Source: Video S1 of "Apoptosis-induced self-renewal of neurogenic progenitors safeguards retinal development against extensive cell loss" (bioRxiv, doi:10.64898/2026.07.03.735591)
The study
The authors induce cell death in the developing zebrafish retina, by heat stress (42 °C for 45 min at 24 hours post-fertilization) or chemogenetic ablation, and film living retinas by light-sheet microscopy.

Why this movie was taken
To follow individual Ath5+ neurogenic progenitors and their progeny. Five parts appear to be joined in one file. Part 1: control, ath5:GFP-CAAX (grey, membrane label of early neurogenic progenitors and progeny). Parts 2-5 are listed under heat stress. Part 2: Tg(ath5:GAP-RFP), grey. Parts 3 and 4: ath5:GAP-RFP (grey) with Tg(crx:GAP-CFP), a photoreceptor precursor reporter, coloured by intensity with a lookup table; a matching figure panel for part 3 is a control, so its condition is unsure. Part 5: heat-stressed, ath5:GFP-CAAX, grey. Dots mark tracked cells. Imaging was every 5 min at 28.5 °C. Clock in hours:minutes; it probably restarts with each part, so time is not continuous across the file. Scale bar 10 µm.

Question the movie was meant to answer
How do the tracked cells and their progeny move, divide and express the reporters in each condition?

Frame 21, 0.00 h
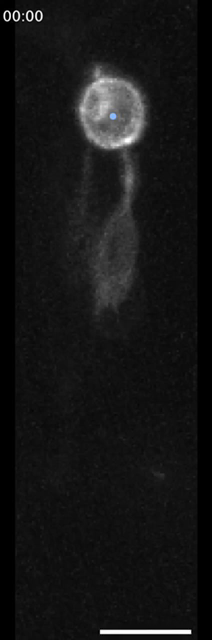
The zebrafish retina at this stage is a pseudostratified neuroepithelium: each progenitor spans from apical to basal surface, its nucleus moves between them, and it rounds up apically to divide. Ath5 (Atoh7) switches on in progenitors committed to making neurons. In earlier work on the unperturbed retina, an Ath5+ progenitor typically divides once more, giving a retinal ganglion cell that moves basally and a sister that becomes a photoreceptor precursor or a precursor of inhibitory neurons. The experiment asks whether these divisions and fates change after extensive cell death; this opening part is the control baseline.

The tracked progenitor appears to be in mitosis, before cytokinesis. GFP-CAAX outlines a nearly spherical cell about 7 µm across, with no cleavage furrow yet. Its smooth outline, without blebs or fragments, argues against apoptotic rounding. It probably lies at the apical surface, which would place basal toward the empty-looking region below. That region is presumably packed with unlabelled or dim cells.

A dimmer, spindle-shaped Ath5+ cell lies basal to it, with a thin process reaching up toward the round cell. This is probably a neighbour still attached apically, with weaker reporter, although part of the process could be the mitotic cell's own basal process.

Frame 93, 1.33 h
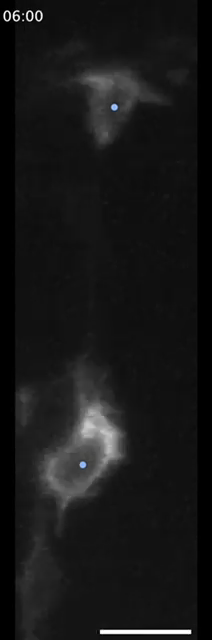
The Ath5+ progenitor divided within ten minutes, and over six hours by the movie clock its two daughters settled at opposite levels of the retina. At 00:10 they lie side by side across a bright shared interface, so the division was within the epithelial plane. Both then descend, to about 12 and 16 µm deep at 1 h, beside bright membrane processes reaching apically. They later diverge: one moves basally, fastest between 3 and 4 h (about 15 µm), and slows sharply near 40 µm deep. Its sister remains some 10-13 µm deep until 3 h, then returns to the apical side.

The deep daughter trails a long apical process at 4 h; by 6 h no clear link to the surface remains. This fits ganglion cell translocation followed by apical detachment. The bright membrane on its apical side may be retracted process, or an overlapping neighbour.

The sister's basal excursion and return match the bidirectional migration known in photoreceptor precursors, but GFP-CAAX alone cannot establish either fate. Daughters born level within the plane thus reached different depths by later migration.

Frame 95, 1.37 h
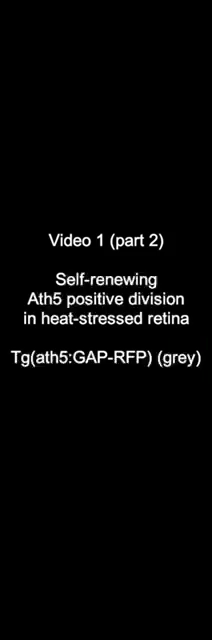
No cells are visible here: the control sequence ends and a title card introduces a different, heat-stressed retina, so nothing in this interval is a response of the cells already followed. In the control, the two daughters separated along the apical-basal axis, and neither was seen dividing again by 6 h. That is a short window for ruling out a later division.

The card calls the next division "self-renewing", which is the authors' interpretation and not yet something the movie has shown. It predicts that at least one Ath5+ daughter will stay a progenitor, round up apically and divide again. GAP-RFP marks membranes, so it should reveal this rounding and cytokinesis. RFP signal in a daughter would not be enough, because inherited reporter protein can outlast ath5 promoter activity.

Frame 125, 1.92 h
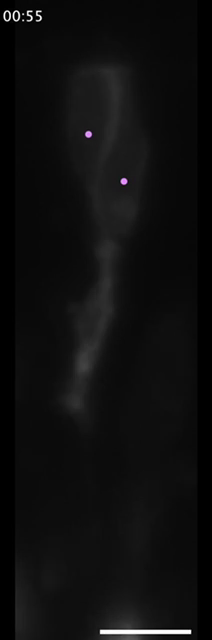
In the heat-stressed retina, an Ath5+ progenitor has just divided at the apical surface, and its daughters are becoming elongated neuroepithelial cells again. At 00:05 GAP-RFP outlines two similar, rounded daughters side by side with a bright shared interface, so the mother divided within the plane of the epithelium.

By 00:35 both somata are teardrop-shaped and narrow into a thick basal process reaching about 35 µm deep, where only a faint strand with a swelling was visible before. The process probably re-forms along the mother's thin, inherited one; whether one or both daughters own it is unresolved. By 00:55 it has irregular side lobes but has lengthened little, suggesting active, exploratory membrane.

Both daughters still appear to reach the apical surface, but one soma now lies about 5 µm deeper. This small offset does not reveal fate: early interkinetic movement or the start of ganglion cell translocation would fit equally. Self-renewal remains untested until a daughter divides.

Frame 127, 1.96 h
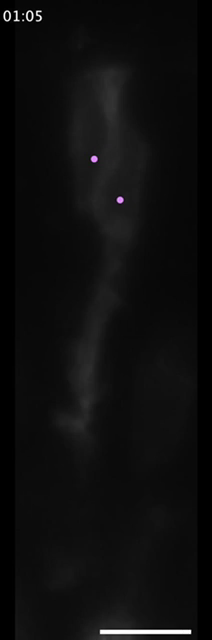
Both daughters are moving their cell bodies away from the apical surface while staying attached to it, so they are probably settling back into a neuroepithelial shape after mitosis. In ten minutes each soma centre has moved about 2 µm deeper, to roughly 10 and 14 µm. The gap between them remains about 5 µm, so the sisters are not yet separating as the control pair did. GAP-RFP shows their shared apical end narrowing to a bright wedge, consistent with thin apical processes forming as the somata leave.

The basal process has become slimmer and smoother, and its tip has advanced by no more than a micrometre or two. The side lobes are largely gone, but a short branch now juts sideways near the tip, supporting active membrane remodelling there. The process appears most continuous with the deeper daughter, while the shallower one ends more bluntly beside it, hinting at unequal inheritance; an overlapping thin process could be hidden. Neither daughter has rounded up, so self-renewal remains untested.

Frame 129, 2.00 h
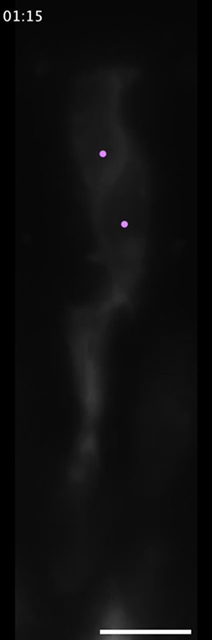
The two daughters have begun to separate along the apical-basal axis. The deeper soma centre advanced about 2.5 µm in ten minutes, to roughly 17 µm, while its sister stayed near 9-10 µm, widening their depth gap from about 4.5 to nearly 8 µm. That pace resembles the control daughter's fast phase (about 15 µm/h), but one short step cannot distinguish ganglion cell translocation from interkinetic movement or displacement by neighbours.

GAP-RFP shows the deeper daughter narrowing toward the apical surface beside its sister, while its basal end advances into the process, as if cell contents are moving basally within an attached cell. This strengthens the earlier impression that it owns the process; inheritance of the basal process accompanies ganglion cell translocation in the unperturbed retina. The process now kinks below the soma, with a broad shoulder that could be a lamella or an overlapping process. Its tip reaches a few micrometres deeper, and the side branch is no longer distinct. Neither daughter has rounded up.

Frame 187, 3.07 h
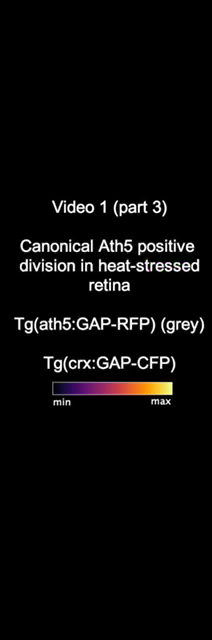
Both Ath5+ daughters in the heat-stressed retina divide again, doubling the lineage to four cells. They first moved to about 30 and 33 µm deep by 03:35, trailing a thin process still anchored apically, and paused there. Between 04:15 and 04:35 both turned back, and the formerly deeper one probably overtook its sister. At 04:55 GAP-RFP outlines one as a sphere at the apical surface, and by 05:05 it has become two. The other rounds up there by 05:25 and gives a side-by-side pair at 05:35, so both divisions fall about 5 to 5.5 h after the mother's. By 05:55 the four cells have re-elongated and lie about 11-29 µm deep.

The separation at 01:15 was therefore not lasting ganglion cell translocation. Fast return after a pause, immediately followed by mitosis, fits premitotic migration of a progenitor; a ganglion cell plus photoreceptor precursor pair would give only one dividing sister. Two early-dividing photoreceptor precursors remain possible without crx. A thin basal process persists throughout, including beneath the second mitotic cell, so it is probably inherited again.

The new card opens another lineage, labelled heat-stressed and canonical. Crx:GAP-CFP should now help identify photoreceptor-fated daughters.

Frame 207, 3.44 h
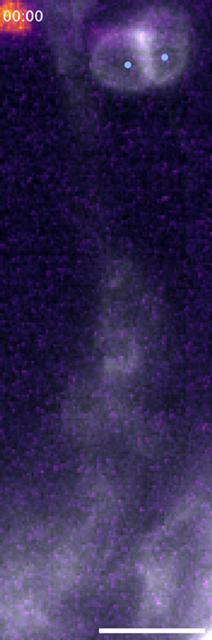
A new Ath5+ lineage begins with its mother just divided at the apical surface, so its daughters cannot be compared in time with the earlier cells. GAP-RFP outlines two rounded sisters about 3.5 µm apart, with their brightest membrane along a shared interface running roughly apical to basal. The division was therefore within the epithelial plane, as in the previous lineage, and orientation alone does not predict self-renewal. No basal process can be traced from either sister.

Neither daughter shows clear crx:GAP-CFP. A faint signal on the apical edge of one could be weak early expression or a neighbour's membrane. A strongly crx-positive patch nearby, probably a photoreceptor precursor, shows that the reporter is detectable here. Deep Ath5+ membrane, some 45-60 µm down, probably belongs to accumulating ganglion cells.

"Canonical" predicts divergent fates, with crx rising in only one daughter, probably after a delay. The card says heat-stressed, but a matching figure says control, so the condition remains unsettled.

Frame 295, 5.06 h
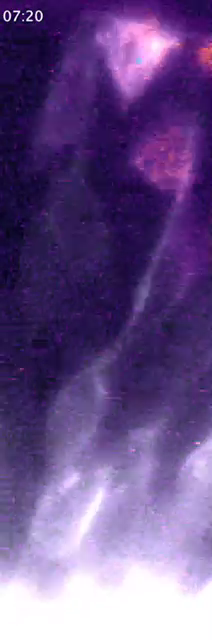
The two Ath5+ sisters take divergent paths, fitting a canonical lineage that gives one ganglion cell and one photoreceptor precursor. Both first travel basally, reaching roughly 20 and 26 µm deep by 02:30, each apparently still attached apically. Early joint descent therefore does not predict fate; the self-renewing pair did this too.

Between 02:30 and 03:40 one sister returns about 15 µm to the apical side and stays there without rounding up to divide. Faint crx:GAP-CFP becomes detectable in it around this arrival, above the tissue at the same depth by 03:40, and strengthens until 07:10. Because CFP takes time to mature, crx transcription may have begun during the return or earlier.

The other sister moves basally in two steps without evident crx. It drops to about 34 µm by 02:50, stays between 29 and 35 µm for three hours, then sinks again from 05:50 to about 46 µm by 06:40. Its long apical process breaks from the soma by 04:50 and is only a floating fragment at 05:10, so the second descent follows apical detachment, as in ganglion cells taking up their final layer. By 07:20 it is no longer marked among the bright basal Ath5+ cells.

A second, untracked crx-positive soma about 13 µm deep, appearing from about 06:00, is probably a neighbour.

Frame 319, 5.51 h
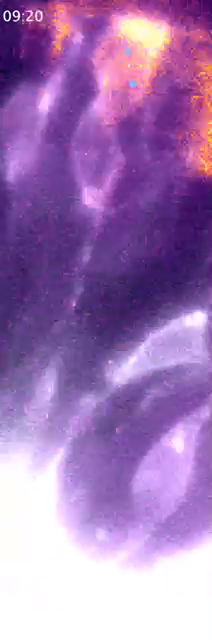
The crx-positive sister divides at the apical surface, so this branch behaves as a photoreceptor precursor with one more division to make. Its tapered soma at 07:20 fills out by 08:00 and is a rounded cell about 8 µm across at 08:20, outlined by bright membrane. Two daughters are tracked from 08:40, roughly 3 µm apart, although their shared boundary is unclear and they soon change relative position. Both lie within crx-rich membrane, which fits two photoreceptor daughters, as known for such precursors in the unperturbed retina; inherited reporter alone cannot prove their fate.

Apical return followed by division therefore does not by itself show self-renewal. The previous lineage still differs, however: there both sisters divided, about three hours earlier, whereas here only the crx-positive one did.

Crx signal now also flanks the daughters, probably neighbouring precursors assembling the photoreceptor layer. The dark basal hollows appear abruptly, suggesting a different imaged plane rather than tissue change.

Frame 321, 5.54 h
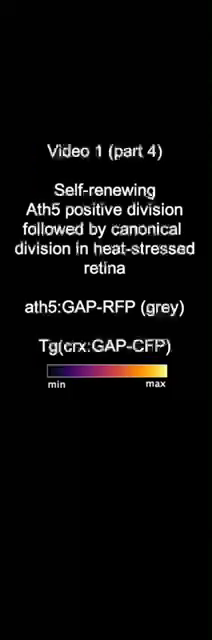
No cells are visible at the end of this interval: the canonical sequence stops with its two crx-positive daughters still close together near the apical surface at 09:20, and a card introduces a different heat-stressed retina. Nothing here is a further response of that lineage.

The card's "self-renewing, then canonical" is the authors' reading, but it sets a stronger test than the earlier self-renewal lineage, which lacked a crx reporter. If an Ath5+ daughter remains a progenitor, it should divide again apically without clear crx:GAP-CFP, and its own daughters should then diverge: one settling basally without crx, the other returning apically and gaining it. A photoreceptor precursor should instead give two crx-positive daughters. Absence of crx at the division alone would be weak evidence, since CFP in the last lineage was faint on apical return and took hours to become strong.

Such an extra round would probably add neurogenic cells before differentiation, a plausible way to offset cell loss.

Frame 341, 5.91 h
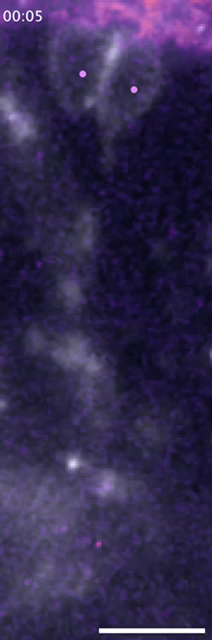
A new Ath5+ lineage starts in the heat-stressed retina with its mother just divided at the apical surface. GAP-RFP outlines two similar, still-rounded sisters about 5 µm apart, with the brightest membrane along their shared, slightly tilted interface. They divided mostly within the epithelial plane, as in both earlier GAP-RFP lineages, so orientation again does not predict fate.

A faint basal tail extends about 5 µm below the pair, probably the start of the inherited basal process. The dim patches further down may be its continuation or overlapping neighbours, so which sister owns it is unclear.

Neither sister shows clear crx:GAP-CFP, as expected this early. The diffuse signal beyond their apical ends has no cell outlines and may be tissue or autofluorescence outside the neural retina. With no distinct crx-positive neighbour, this retina may be at an earlier stage, and reporter sensitivity here is unproven. Diffuse Ath5 signal beyond about 40 µm depth could be early ganglion cells.

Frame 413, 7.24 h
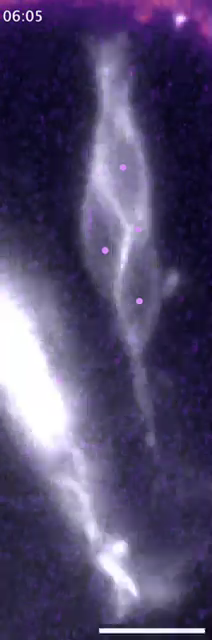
Both daughters in this heat-stressed lineage divide again, almost together, and probably as progenitors. They first descend on thin apical attachments, to about 23 and 34 µm deep by 02:05, then linger near 24-33 µm until 04:35. Within half an hour both return to the apical surface: GAP-RFP outlines them rounding side by side at 05:05 and as two overlapping spheres at 05:15. At 05:25 they are replaced by smaller cells, and four marks are followed from then on. This fast return after a pause fits active apical migration before mitosis.

One of the rounding sisters keeps a basal process about 20 µm long at 05:05, and a thin strand is still visible below the spheres, supporting inheritance of the process through division. By 06:05 the four cells have re-elongated and moved back to roughly 12-25 µm, one of them marked only faintly and probably outside the sharpest plane.

Neither sister shows crx:GAP-CFP distinct from the diffuse signal at the surface. Division of both sisters about 5 h after birth matches the first self-renewing lineage and precedes the photoreceptor precursor's roughly 8 h, strengthening the self-renewal reading. Missing crx remains weak evidence given reporter delay. GAP-RFP outlines the cells more strongly, probably through continued ath5 expression. The canonical phase remains untested.

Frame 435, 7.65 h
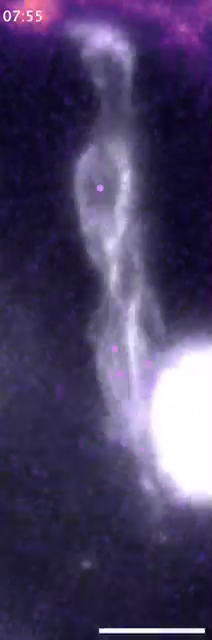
The four cells of the doubled lineage re-enter a basal phase together, so none has committed visibly to one layer straight after the extra division. They descend from about 12-25 µm deep at 06:05 to 21-33 µm at 07:35, still connected to the apical surface through a narrow bundle of GAP-RFP-labelled processes. One is followed by a fainter mark, probably outside the sharpest plane, so its position depends on the tracking.

Between 07:35 and 07:55 one cell moves back about 7 µm apically, while the others stay near 29-32 µm. This is the first divergence expected of the "canonical" phase, and the fast return suggests active migration. It could mark a photoreceptor precursor, but another premitotic return would look the same; the cell has not rounded up and shows no distinct crx:GAP-CFP.

No cell has clearly detached apically. The basal process is lost from view beside a saturated Ath5+ neighbour, so its inheritance is unresolved.

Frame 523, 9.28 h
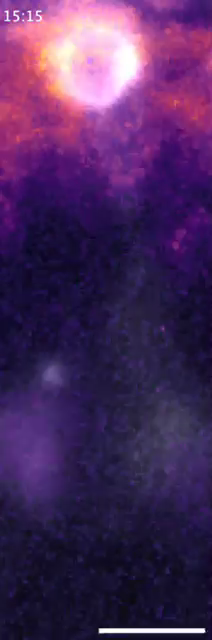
The four cells now separate along the apical-basal axis, but one of them also divides again. The first to return is about 3 µm deep by 09:05 and stays there, tapered, without rounding up. Crx:GAP-CFP increases around it from then on, at first no more than in the surrounding apical tissue. Long apical residence without early mitosis favours a photoreceptor precursor over the premitotic return I left open.

A second cell leaves the deep group about 09:15, pauses near 11-14 µm, and reaches the apical surface by 11:05. It rounds up between 11:25 and 11:45 and is two tracked cells by 11:55, sharing a bright interface at 12:15. Its crx signal is weaker than its surroundings. Division about 6.5 h after birth lies nearer the earlier self-renewing rounds than the precursor's 8 h, so another progenitor division is possible, although an early precursor mitosis would also fit. Its daughters move back to about 8 and 15 µm by 14:05.

Another cell stays near 27-31 µm without evident crx. A basal process below it ends in a swelling near 50 µm at 10:25, fitting ganglion cell differentiation, perhaps an early axon. It later fades from the imaged plane, so its fate is unconfirmed, and the fourth cell's is unresolved.

At 15:15 the first, now strongly crx-positive cell is spherical, about 8 µm across, at the apical surface. It is probably entering a photoreceptor precursor's terminal mitosis, about 10 h after birth. Crx rises around it too, as neighbouring precursors probably build the photoreceptor layer.

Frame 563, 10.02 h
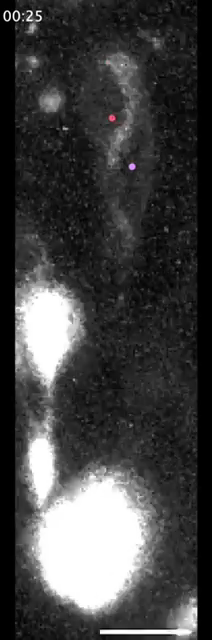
The crx-positive cell probably completes a photoreceptor precursor's terminal division. It is still a sphere at 15:25; by 15:45 narrow, elongated crx-rich membrane replaces it, and two marks lie either side of a bright interface, about 3 µm apart at 16:05. No furrow was seen, so the count relies partly on the tracking. This supports a canonical phase following an extra round, although its ganglion cell branch remains unconfirmed.

A different heat-stressed lineage then begins. At 00:05 GFP-CAAX faintly outlines two rounded sisters side by side at the apical surface, so the mother divided within the epithelial plane, as in the other lineages; this again says nothing about fate. By 00:25 both taper basally along a bright, sinuous interface, and one lies about 5 µm deeper. Their weak signal beside saturated deeper cells, probably differentiating ganglion cells, fits recent ath5 onset. Small bright round bodies beside them may be fragments of dying cells, though nothing here labels death.

The card claims two self-renewing rounds. Without crx, a second apical division could instead be a photoreceptor precursor's, so its timing and the daughters' later divisions must distinguish them.

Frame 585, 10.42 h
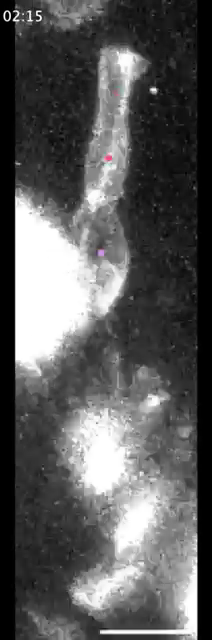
The two sisters re-form their neuroepithelial shape after mitosis and begin moving basally while apparently still attached to the apical surface. GFP-CAAX shows each soma filling one side of a shared, bright, S-shaped interface, with the deeper sister narrowing apically beside the other. Their depth gap grows from about 5 to 9 µm by 01:15, mainly because the deeper soma advances about 3 µm while the shallower one ends close to where it began. Between 01:55 and 02:15 both then descend about 4 µm, the deeper to roughly 22 µm and her sister to about 12 µm, so the gap hardly changes.

A basal process becomes traceable to about 43 µm by 01:15, ending in a small splayed tip. It appears continuous with the deeper sister, although a thin process from the other could run alongside. It comes and goes afterwards and is lost by 02:15, probably by leaving the imaged plane rather than by retraction.

The sisters' brighter membranes probably report rising ath5-driven expression. As in earlier lineages, early basal movement cannot distinguish self-renewal from differentiation; neither has rounded up.

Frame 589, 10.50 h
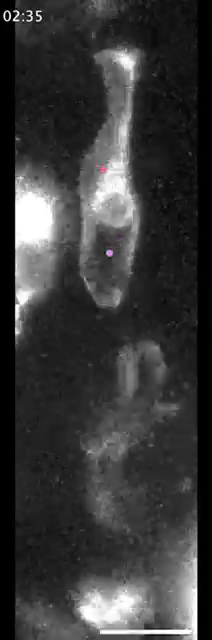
Both sisters remain in the post-mitotic basal phase, and neither is returning to divide. The shallower soma creeps from about 12 to 13 µm deep in twenty minutes. The deeper one ends near 22 µm where it began, so its earlier 4 µm advance has paused, if it is not just moving in small steps.

GFP-CAAX outlines a slender stalk that flares into a bright apical foot, so the cells are still anchored there. It is probably built from both sisters' processes, since the shallower soma tapers into it alongside a bright strand that runs on toward the deeper one. The deeper soma is elongated, its dark interior probably mostly nucleus. The bright, rounded membrane between the somata could be overlapping cell ends or the deeper cell's apical endomembrane.

A faint thread below the deeper soma at 02:25 supports a persisting basal process. Its absence at 02:35, when neighbouring cells also change abruptly, probably reflects a different plane.

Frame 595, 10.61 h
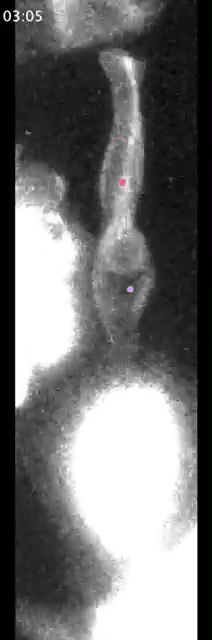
The deeper sister resumes moving basally, so the pause I described was brief. Her soma advances about 3 µm in the first ten minutes, then slows, reaching roughly 26 µm deep by 03:05. The shallower sister barely shifts, from about 13 to 14 µm, and the gap widens to nearly 12 µm. Both seem to remain anchored apically: a bright strand and a dimmer one run together into the flared foot, fitting two apposed processes.

The deeper soma becomes spindle-shaped, and by 02:55 GFP-CAAX shows it tapering into a basal process. This supports a change of plane, rather than retraction, behind the loss of the process at 02:35. A saturated Ath5+ neighbour then obscures its end.

The round, membrane-rich patch travels with the deeper soma, just apical to the dark, probably nuclear region. That favours this cell's own apical endomembranes, perhaps Golgi and endosomes, although the sister's overlapping basal end remains possible. Neither cell has rounded up, so fate stays open.

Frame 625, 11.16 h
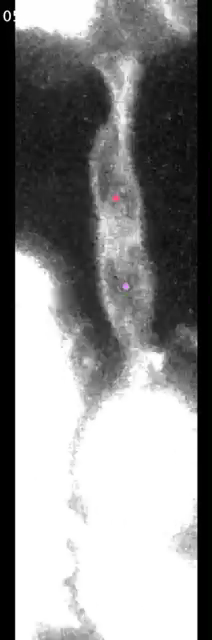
The deeper sister finishes her basal excursion, pauses, then turns back toward the apical surface, arguing against steady ganglion cell translocation. Her soma reaches about 30 µm deep by 03:35, holds there until 04:45, then rises roughly 6 µm soon after 05:00, before settling near 25 µm. That single step exceeds the earlier jitter and fits active apical migration, although crowding could contribute. Her sister drifts to about 18 µm by 03:55 and returns only to 16 µm, so their gap narrows to about 9-10 µm.

GFP-CAAX still shows the paired apical stalk narrowing above the somata and ending in a stable foot, so both probably remain anchored. A pause near 30 µm before return resembles the earlier self-renewing lineages, but a photoreceptor precursor also returns. Neither sister has rounded up.

Small round Ath5+ bodies, about 4 µm across, appear transiently nearby; they may be dying-cell fragments or cells crossing the imaged plane.

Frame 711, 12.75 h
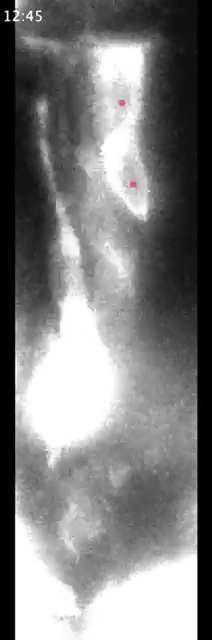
Both Ath5+ sisters divide again within about half an hour of each other, and one of their daughters later divides once more. The shallower sister reaches the apical surface first: GFP-CAAX outlines a sphere about 8 µm across at 06:25, split by a bright oblique interface at 06:35. The other, which holds the basal process at 06:15, probably forms the second sphere at 06:55, which is two adjoining cells by 07:05. Four cells are then tracked. Her return from 30 µm was therefore probably premitotic. Divisions 6.5-7 h after birth are somewhat later than in the earlier self-renewing lineages but again paired.

Two of the four stay about 5-14 µm deep, increasingly faint, and are not marked after 10:55. A third sinks to about 29 µm, rises apically by 08:05 and is then lost from the tracking.

The fourth, born at the 06:35 division, moves basally to about 28 µm by 08:45 on a long apical process. From 10:15 it returns quickly, rounds up by 11:25, and at 11:35 is dividing side by side within the epithelial plane. By 12:45 its daughters have elongated and lie about 6 and 15 µm deep.

This third mitosis comes about 5 h after the cell's own birth, like the earlier extra rounds and sooner than the crx-positive precursor's 8 h. It therefore supports two consecutive self-renewing rounds, although without crx a photoreceptor precursor's division cannot be excluded.

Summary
Ath5+ progenitors divide at the apical surface of the retina, and their daughters move basally while still attached apically. Their later route then begins to reveal fate. In the control, the two daughters had settled at opposite depths by 06:00. In part 3, whose condition is unsure, one sister moved in two steps to about 46 µm deep without evident crx, like a ganglion cell. The other returned apically by 03:40, when crx became faintly detectable, and rounded up and divided at about 08:20-08:40, like a photoreceptor precursor.

In the other three heat-stressed lineages, both daughters instead returned and divided about 5-7 h after birth, giving four cells: at 04:55-05:35 in part 2, at about 05:15-05:25 without distinct crx in part 4, and at 06:25-07:05 in part 5. In part 4 one of the four then became strongly crx-positive and rounded up at 15:15, while another divided at about 11:55. In part 5 one of the four divided again at 11:35. Extra rounds would yield more cells before differentiation, a plausible way to offset losses, though the movie does not show cell death or retinal recovery.

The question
The movie answers it partly. Movements are clear: joint early descent (part 2, 01:15), then either divergence (control to 06:00; part 3, 02:30-06:40) or rapid apical return and division of both sisters (part 2, 04:15-05:35; part 4, 04:35-05:25; part 5, 06:05-07:05). Reporter behaviour is clearest in part 3, where crx rises in only one branch, and part 4, where it is strong only long after the extra division.

Self-renewal is best supported in part 4. Parts 2 and 5 lack crx, so photoreceptor precursor mitoses cannot be excluded, although both sisters dividing early argues against a canonical pair. Some later identities rely on the tracking, and ganglion cell fates were not confirmed. With one lineage per part, the movie cannot show how often each pattern occurs or that stress caused it; a companion movie (Video S2, part 3) shows a similar extra division in a control retina.

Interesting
1. In part 3 crx became detectable only around apical return and strengthened for hours, and early descent looked alike in differentiating and re-dividing pairs. Fate may stay open during descent, or crx:CFP may simply be a late readout. I am confident of the timing in part 3, but not its cause, and diffuse apical signal limits the comparison in part 4. Live crx transcription imaging would test this.

2. Sisters divided within about half an hour of each other in parts 2, 4 and 5, but the next generation was less uniform: in part 5 only one of four cells was seen dividing again. Sisters may inherit a shared cell-cycle state that diverges later. I am fairly sure of the paired divisions, less so of the later asynchrony, because marks were lost. Adding PCNA or FUCCI and crx reporters would separate these.

3. A basal process seemed to persist through division, yet sisters with and without it returned apically and divided. Its inheritance is known to aid basal movement of Ath5+ progenitors (PMC7679139), but may not commit a cell to ganglion cell fate. My confidence is moderate, because overlap and focus obscure ownership. Sparse mosaic labelling, then laser cutting of the process, would test it.

